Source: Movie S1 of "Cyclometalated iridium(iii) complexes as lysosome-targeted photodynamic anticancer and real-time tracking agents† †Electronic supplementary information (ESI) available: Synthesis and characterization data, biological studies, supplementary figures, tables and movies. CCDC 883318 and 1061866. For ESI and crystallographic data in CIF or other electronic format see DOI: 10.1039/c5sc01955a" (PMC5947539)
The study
The authors made four cyclometalated iridium complexes with β-carboline ligands. They are designed as photosensitizers, which produce singlet oxygen when lit, and as imaging probes for lysosomes. The authors test them in cultured human cells, in the dark and with visible light.

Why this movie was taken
It follows cells after photodynamic treatment; a companion movie shows loaded cells without it. A549 human lung carcinoma cells were loaded with complex 2 (10 µM, 12 h), then irradiated (120 s, 4.8 J cm-2; the study's treatment light is 425 nm). Confocal imaging began immediately afterwards. The only signal, shown in yellow, is the phosphorescence of complex 2 itself (excitation 405 nm, emission 580 ± 30 nm). It is used as a lysosome probe and emits more strongly at acidic pH. There is no second marker. Single panel; images were taken every 5 min, but some file frames are repeats. The first and last frames show no clock or scale bar.

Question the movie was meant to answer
After light treatment, do the brightness and distribution of the complex's signal inside the cells change or stay the same, and over what time?

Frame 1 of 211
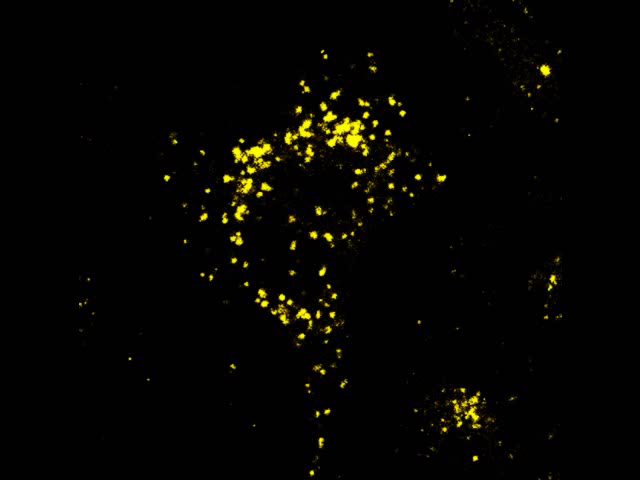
These A549 lung carcinoma cells have concentrated complex 2 in their lysosomes, the acidic compartments where hydrolases such as cathepsins break down endocytosed and autophagic material. Proton pumps (V-ATPases) keep the lysosome lumen near pH 4.5–5, and the basic β-carboline ligand is probably protonated and trapped there, where the complex also emits more strongly. Light turns this probe into a weapon: the excited complex passes energy to oxygen, and the singlet oxygen formed reacts within a fraction of a micrometre, so the first targets should be the lysosome's own membrane and contents. In other photosensitized cells, such damage can permeabilize lysosomes, releasing protons and cathepsins that can trigger apoptosis. The movie asks whether the complex stays put or escapes.

Immediately after irradiation, the lysosomes still appear to hold the complex. The central cell shows discrete puncta, crowded around a dark region that is probably the nucleus and strung along a narrow extension, a normal perinuclear-to-peripheral lysosome distribution. Neighbouring cells carry fewer or dimmer puncta, perhaps because of uptake or focal plane. The cytosol and nucleus are nearly dark, so no large-scale release is evident, although leaked complex would be diluted and dimmer at neutral pH, so a small leak could go unseen.

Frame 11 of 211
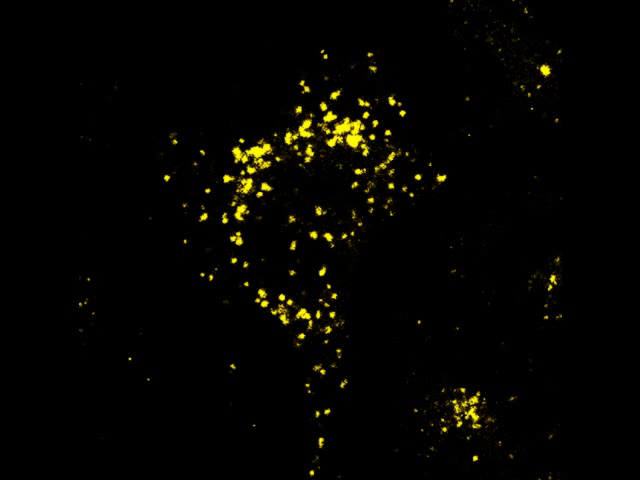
The lysosomes show no change here: every punctum in the central cell, from the perinuclear clusters to the row along the narrow extension, keeps its place, shape and brightness, and the cytosol and probable nucleus stay dark. The neighbouring cells are equally unchanged.

This is probably not a biological standstill. In living cells, motor proteins carry some lysosomes along microtubules and others jiggle in place, so after even one 5-min interval some puncta should have shifted. A match this exact, down to the faintest specks, suggests that these file frames repeat the first image. They therefore cannot show that the lysosomal membranes have withstood the singlet oxygen, or that transport has stopped. The starting state still stands, with complex 2 held in lysosomes just after irradiation, and any leak or loss of acidity has yet to be tested by a new image.

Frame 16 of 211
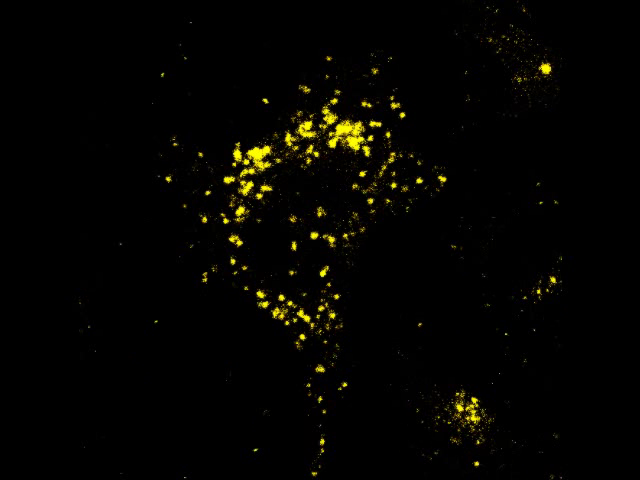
The lysosomes are still holding complex 2, and they are still moving, so this is the first genuinely new image, probably one 5-min step on. The large perinuclear clusters and many single lysosomes stay almost where they were, while small peripheral ones rearrange: puncta along the narrow extension have changed position, and a separate punctum now lies beyond the upper perinuclear clusters. That mix is what one expects if motors move some lysosomes along microtubules while others stay clustered, and it suggests that the treatment has not stopped transport outright.

Many puncta now have grainier edges, and some smaller ones look dimmer, as do several in the lower neighbouring cell. This could be an early loss of acidity or complex from damaged lysosomes, but focus drift, bleaching or a noisier scan would look similar. The cytosol and probable nucleus remain nearly dark, so widespread release is not visible.

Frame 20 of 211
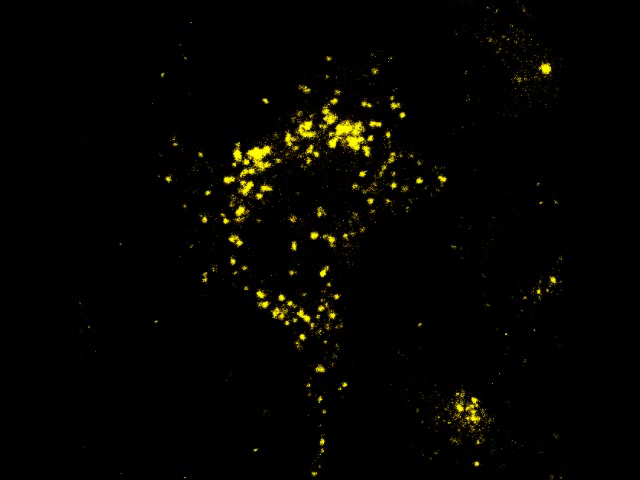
The lysosomes show no visible change over this interval: the perinuclear clusters, the puncta along the narrow extension and the neighbouring cells' puncta all match the previous image. The match includes the scattered single specks and grainy edges, which a fresh scan would redraw even if every lysosome stood still, so this is almost certainly the same 5-min image held on screen.

The cell's state is therefore still the one described before, with complex 2 largely confined to lysosomes and the cytosol and probable nucleus nearly dark. Nothing here shows whether the slight dimming and graininess of some puncta mark early membrane damage or loss of acidity, or only noise, bleaching or focus. If singlet oxygen has begun to permeabilize lysosomes, the next new image should show progressive dimming of the same puncta or a rising diffuse signal around them.

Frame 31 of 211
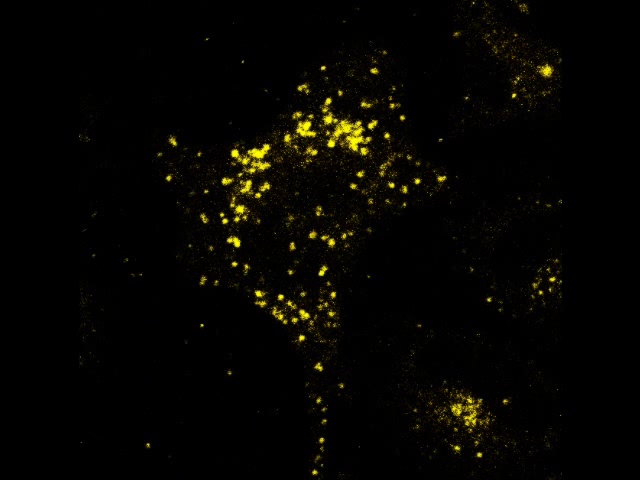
The lysosomes are probably starting to leak, and this is an abrupt step. In this new image, likely about 10 min after irradiation, a grainy signal from complex 2 spreads through the cytosol of the central cell, about doubling there and rising several-fold in the outer lobes, enough to trace the cell's outline. The neighbouring cells show it too, while the gaps between cells stay dark, so general background noise is unlikely. This meets the earlier prediction for membrane damage: singlet oxygen oxidizes lysosomal lipids and proteins, and the membrane then lets protons and complex out.

The leak looks partial. Most puncta remain nearly in place, but the brightest ones dim and the perinuclear clusters look less solid, which higher detector gain alone would not do. The neighbours' total signal, however, also rises by well over half, although complex released into neutral cytosol should emit less. Complex packed in lysosomes may have been quenching itself, or a change in focus or detection may have revealed dim signal that was cut off before. Sparse signal also lies over the probable nucleus, but could come from cytoplasm above or below it. The movie cannot show whether cathepsins escape as well.

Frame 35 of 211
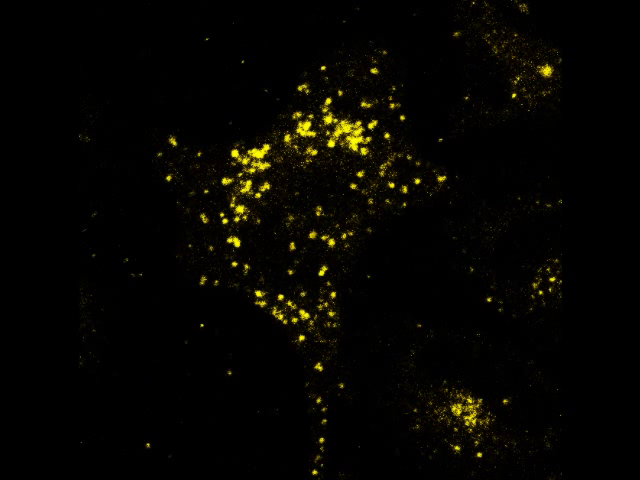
The lysosomes and the cytosolic haze of complex 2 show no change over this interval. Every punctum keeps its place and brightness, and even the sparse grains scattered through the cytosol match. Those grains would be redrawn by any fresh scan, so this is almost certainly the same image, from probably about 10 min after irradiation, still on screen.

The suspected leak has therefore been neither confirmed nor ruled out, and the pause does not mean that lysosomes have resealed or that escape has levelled off. The cells' last known state is a mixed one, with most lysosomes still bright beside a faint cytosolic signal. If the membranes are failing, the next new image should show more haze while the same puncta fade; a focus or gain shift would more likely leave the haze steady or reverse it.

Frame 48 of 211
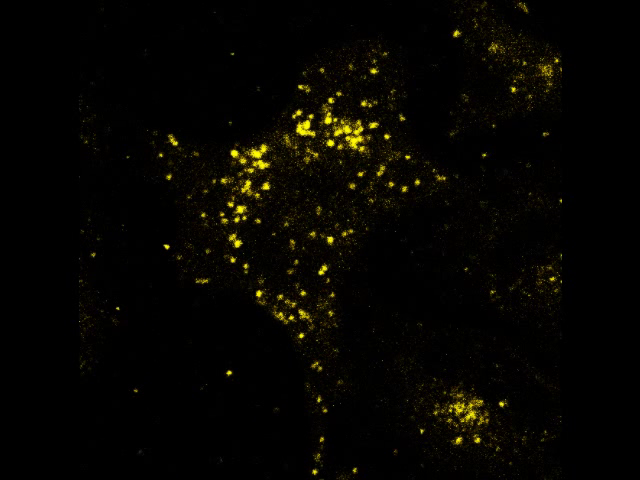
The lysosomes now seem to be losing complex 2 progressively into the cytosol. In this new image, probably about 15 min after irradiation, the haze in the central cell is denser and spreads across the probable nucleus, while the perinuclear clusters thin into separate puncta and several lysosomes near the narrow extension fade. Higher gain alone would not raise the haze and dim the puncta together, so the earlier prediction of leakage is supported, though a focus shift could still contribute.

The loss is uneven: some lysosomes stay bright beside others that have faded. This suggests that each fails separately, perhaps according to its load of complex and the oxidative damage its membrane took. In the upper neighbouring cell, a compact bright punctum has become a dimmer, diffuse patch. Movement out of the focal plane would do this as readily as damage, so this one image is not evidence that it burst.

Some small peripheral puncta have changed position, so transport probably persists in part.

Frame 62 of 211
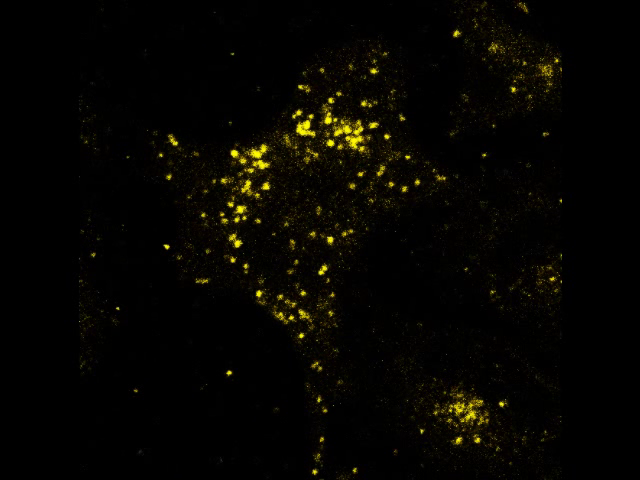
The lysosomes and the cytosolic haze of complex 2 show no change over this interval. The perinuclear clusters, the faded puncta near the narrow extension and the fine grains over the probable nucleus all match, so this is almost certainly the image from probably about 15 min after irradiation, still held on screen.

The match therefore does not show that the surviving lysosomes are stable or that leakage has paused. The cell's last known state is partial loss, with many lysosomes still bright enough to suggest they retain complex and probably some acidity, beside dimmer ones and a diffuse cytosolic signal. Whether the bright ones are resistant or only slower to fail is open. If oxidized membranes keep giving way, the next new image should show fewer bright puncta. If only the most damaged lysosomes failed, the remaining puncta should hold their brightness.

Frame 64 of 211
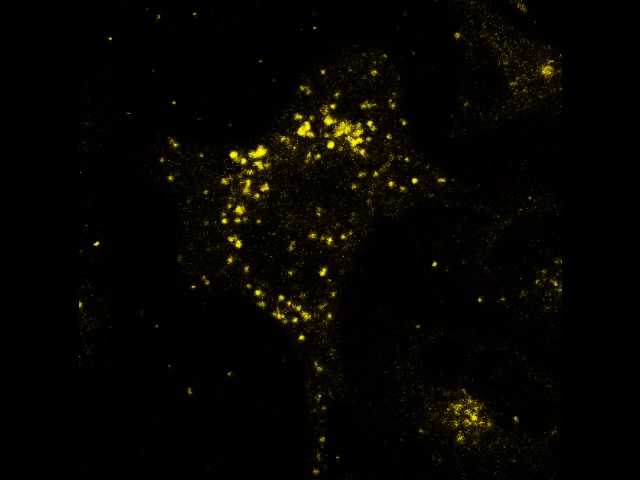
The lysosomes appear to be failing further, but at different rates from cell to cell. In this new image, probably about 20 min after irradiation, the upper neighbouring cell has lost several of its smaller puncta and carries a diffuse signal of complex 2 around a dark oval, probably its nucleus. Its one large punctum, blurred in the previous image, is compact again and partly regains its brightness, which fits movement through the focal plane better than rupture. The lower neighbour's cluster is dimmer and has lost some sharp puncta at its edge. In the central cell, many lysosomes in the perinuclear clusters stay bright and nearly in place, while others, including puncta at its upper edge and along the narrow extension, fade.

The central cell's haze has not clearly risen, so escape there is probably slow or partial. Complex that leaks into neutral cytosol should also emit less, so a steady haze does not exclude continued leakage; focus drift or bleaching could explain part of the fading. Persistent bright lysosomes suggest that some membranes still hold complex, and probably acid.

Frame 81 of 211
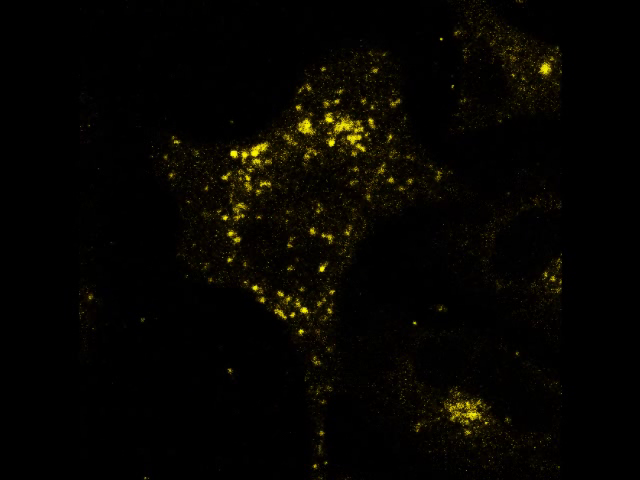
The central cell's lysosomes are probably still leaking complex 2 into the cytosol. In this new image, likely about 25 min after irradiation, the cytosolic haze is denser than before while many lysosomes dim and lose their crisp outlines, notably those beside the probable nucleus and toward the cell's side extension. Rising haze with fading puncta fits a gradual loss of membrane integrity and acidity, although a small focus shift could blur lysosomes too. The larger perinuclear lysosomes stay bright in places and nearly where they were, so retention still varies between organelles.

The neighbours do not simply follow. The upper cell's large punctum is compact and about as bright as it was at 10 min, so its earlier dimming was temporary, while the haze around it has also grown. The lower cell's cluster has brightened slightly. The central cell keeps its outline, with no obvious blebbing or shrinkage, so the leak seems to precede any gross collapse.

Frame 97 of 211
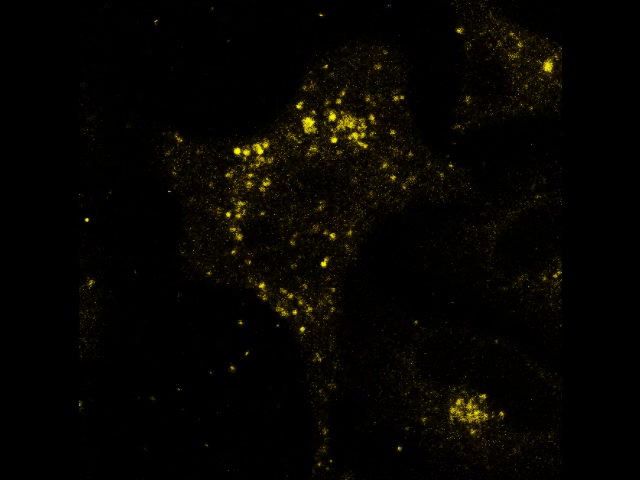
The central cell's lysosomes are still giving up complex 2, and this step brings one of the largest losses of bright puncta, yet the cytosolic haze stays level. In this new image, probably about 30 min after irradiation, many single puncta beside the probable nucleus, near the side extension and at the base of the narrow extension have dimmed or vanished, leaving a fine, even haze in the cytosol and the narrow extension. Complex leaking into neutral cytosol should emit less there, so leakage need not raise the haze; bleaching, or escape from the cell, could also keep it level.

Some perinuclear lysosomes stay bright and now look rounder and better separated. They may be the more intact ones, or be swelling as oxidized membranes let ions and water in. The lower neighbour's cluster also resolves into distinct puncta, so overall defocus is unlikely, although a small focal shift could affect cells of different height differently.

The central cell shows no obvious blebbing or shrinkage. Specks in the cell-free space have changed place, as they do between earlier images too, so they are probably drifting particles rather than vesicles shed by this cell.

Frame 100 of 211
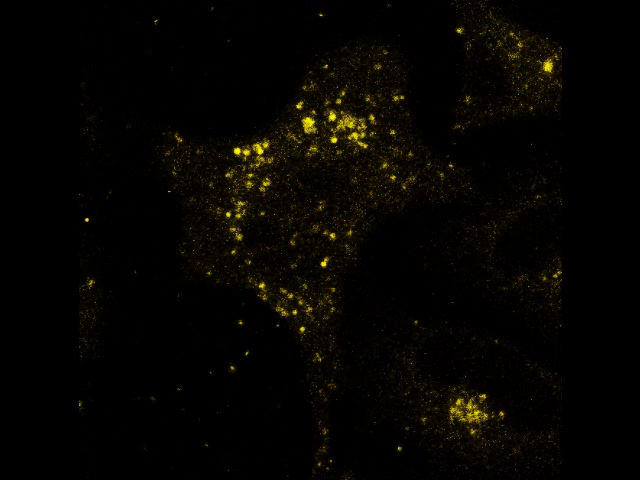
The lysosomes and the cytosolic haze of complex 2 show no change over this interval. The bright, rounded perinuclear lysosomes, the faded puncta toward the side extension and the fine grains through the cytosol all match, as do the neighbours' puncta, so this is almost certainly the same image, from probably about 30 min after irradiation, still on screen.

The match therefore says nothing about whether leakage has slowed or the surviving lysosomes have stabilized. The central cell's last known state is still uneven loss, with a bright minority of lysosomes beside many dimmed ones and a diffuse cytosolic signal. Whether the rounded lysosomes are intact or swelling is also open: intact ones should keep their size and brightness in the next new image, whereas swelling ones should enlarge and then fade as their membranes give way.

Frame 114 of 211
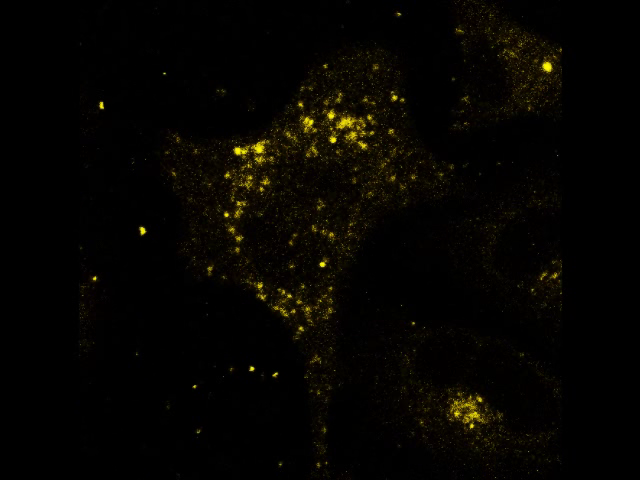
The central cell's lysosomes keep losing signal from complex 2, and the cytosolic haze again does not rise with the loss. In this new image, probably about 35 min after irradiation, one bright perinuclear clump looks thinner and puncta toward the side extension have faded, while the haze looks level or slightly weaker. Released complex may be diluting, dimming at neutral pH, or leaving the cell; bleaching or a focus shift could also lower both signals. Uniform bleaching is less likely, because a punctum in the upper neighbour stays bright and compact.

The rounded lysosomes have not visibly enlarged, so swelling gains no support. About two-thirds of the puncta, including the row beside the probable nucleus, reappear in nearly the same places. That is only slightly more than in earlier steps, and unirradiated cells in the companion movie hold their puncta in place at least as well, so it is no evidence that the treatment has slowed transport.

The cell keeps its outline without obvious blebbing.

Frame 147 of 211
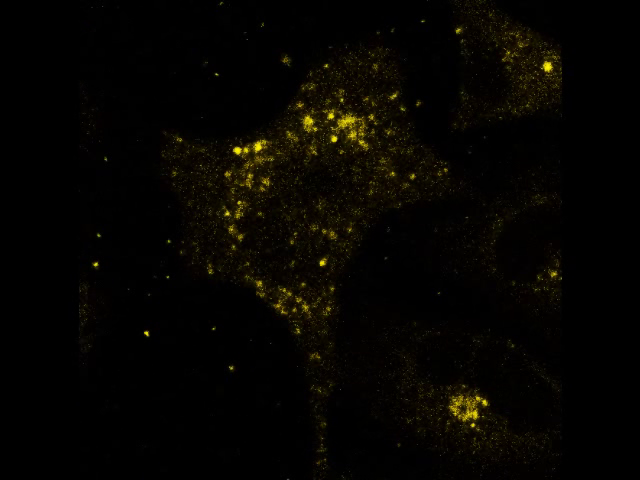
The central cell's lysosomes are now losing complex 2 slowly, and a more persistent minority still holds it. By this image, probably about 45 min after irradiation and two scans on, the weaker puncta at the base of the narrow extension and in the row beside the probable nucleus have softened and faded further. The brightest perinuclear lysosomes keep nearly the same place, size and brightness. That persistence favours relatively intact membranes over swelling and impending rupture. Perhaps they took less oxidative damage or were repaired, but the probe cannot tell these apart. The cytosolic haze is level or slightly higher, so slow leakage may be balancing dilution, bleaching or loss from the cell.

The lower neighbour's lysosomes now sit in a compact ring around a dim centre, close beside its nucleus. They may be gathering around the microtubule-organizing centre, where lysosomes cluster in other cells under oxidative stress (PMC9670204); a swollen vacuole's rim would look similar.

Small peripheral puncta still shift, so some movement remains, though it need not be motor-driven. The central cell shows no obvious blebbing or shrinkage. Whatever has leaked has not yet caused visible collapse.

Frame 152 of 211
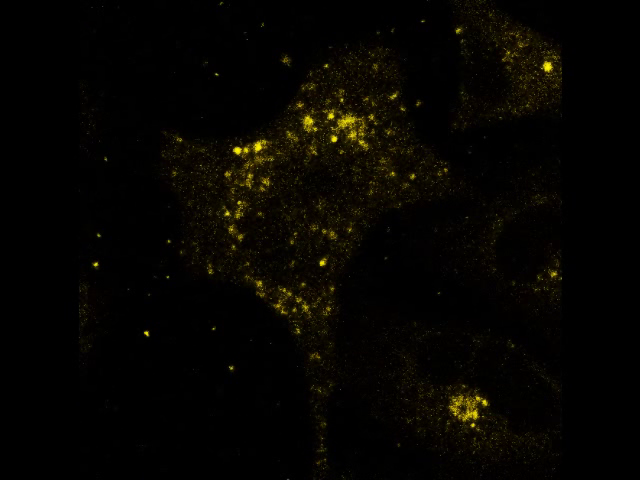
The lysosomes and the cytosolic haze of complex 2 show no change over this interval. The bright perinuclear lysosomes, the softened puncta at the base of the narrow extension, the neighbours' clusters and even the fine grains through the cytosol all match, as do the drifting specks outside the cells. This is almost certainly the same image, from probably about 45 min after irradiation, still on screen.

The match therefore adds no evidence that the bright minority of lysosomes is resistant, or that leakage and loss of complex have come into balance. The central cell's last known state is partial loss: a few lysosomes still hold complex, and probably some acidity, among many dimmed ones. If those few have intact membranes, they should stay bright in the next new image while the weaker puncta fade; if they are only failing later, they should begin to dim too.

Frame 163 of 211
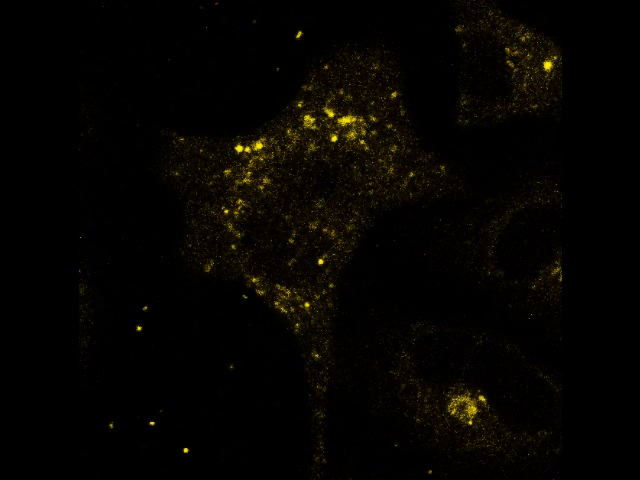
The surviving lysosomes are separating further from the failing ones. In this new image, probably about 50 min after irradiation, the central cell's brightest compact lysosomes, including the trio along its upper edge and the round one below the perinuclear cluster, still hold complex 2 in nearly the same places. Weaker puncta toward the side extension and beside the probable nucleus fade or blur into the haze. This matches the prediction for a minority with relatively intact membranes, which probably still keep some acidity, though a brighter starting load could also make them slower to fade.

The change is not simply loss: the large perinuclear clump contracts to a smaller but brighter bar, and one punctum at the base of the narrow extension becomes sharper. Lysosomes there have probably drawn together or moved into focus. The haze stays roughly level, so released complex is not visibly accumulating. The lower neighbour's lysosomes keep their compact ring, slightly dimmer, and the upper neighbour keeps its bright lysosome. The central cell broadly keeps its outline, without obvious blebbing.

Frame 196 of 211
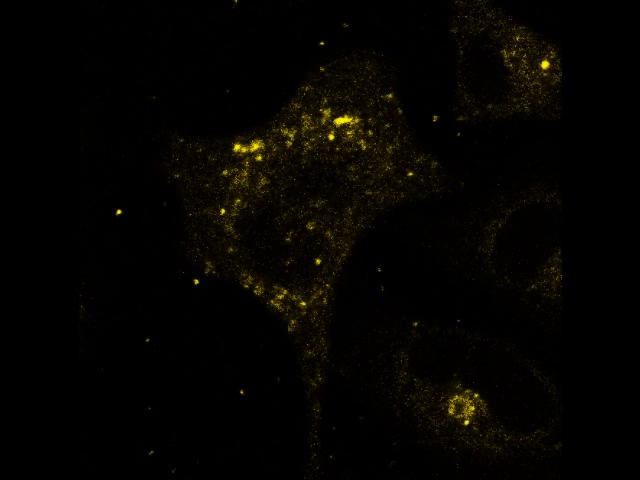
The persistent lysosomes of the central cell now diverge in brightness, but part of the change is probably optical. By this image, probably about 60 min after irradiation and two scans on, two bright lysosomes in the perinuclear cluster have faded to diffuse patches, mostly in the last step. Late failure of membranes that held complex 2 for nearly an hour would fit. However, they fade together, in a step where every cell dims somewhat and the central cell's puncta change pattern more than usual, so a focal shift is a strong alternative. The round one below the cluster and the one beside the base of the narrow extension persist but look dimmer, and the trio along the upper edge has blurred together.

Loss is not one-way: the neighbouring perinuclear clump first dimmed, then became a compact bright bar, so lysosomes may have clustered or moved into focus. The haze is thinner over the probable nucleus, showing it again as a dark oval, which a shifted optical slice would also explain. Complex is therefore not visibly building up in the nucleus. The upper neighbour still holds its bright lysosome, and no cell shows obvious blebbing.

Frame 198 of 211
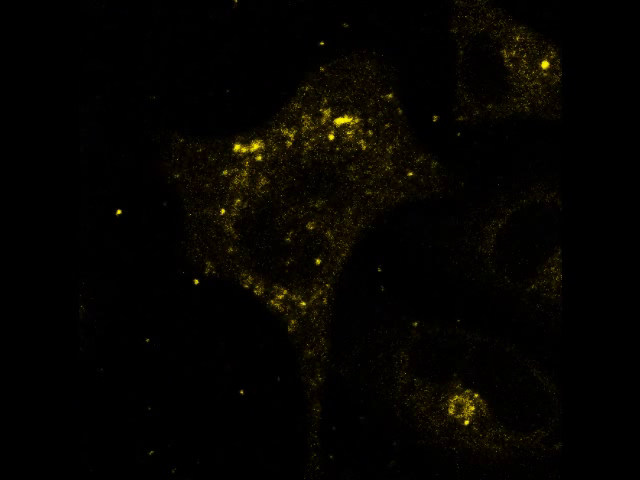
The lysosomes and the cytosolic haze of complex 2 show no change over this interval. The compact perinuclear bar, the blurred trio along the central cell's upper edge, the neighbours' lysosomes and even the drifting specks outside the cells all match, so this is almost certainly the same image, from probably about 60 min after irradiation, still on screen.

The match therefore cannot show whether the late fading of once-persistent lysosomes continues, or would reverse with focus. The cells' last known state is still mixed: a few lysosomes hold concentrated complex, and probably some acidity, while the central cell's cytosol carries a thin haze that has not visibly filled the probable nucleus. The lower neighbour's lysosomes still form a compact ring beside its nucleus, so that arrangement has lasted for several scans. Without a membrane or microtubule marker, the movie cannot decide between lysosomes gathered around the microtubule-organizing centre and the rim of a swollen vacuole.

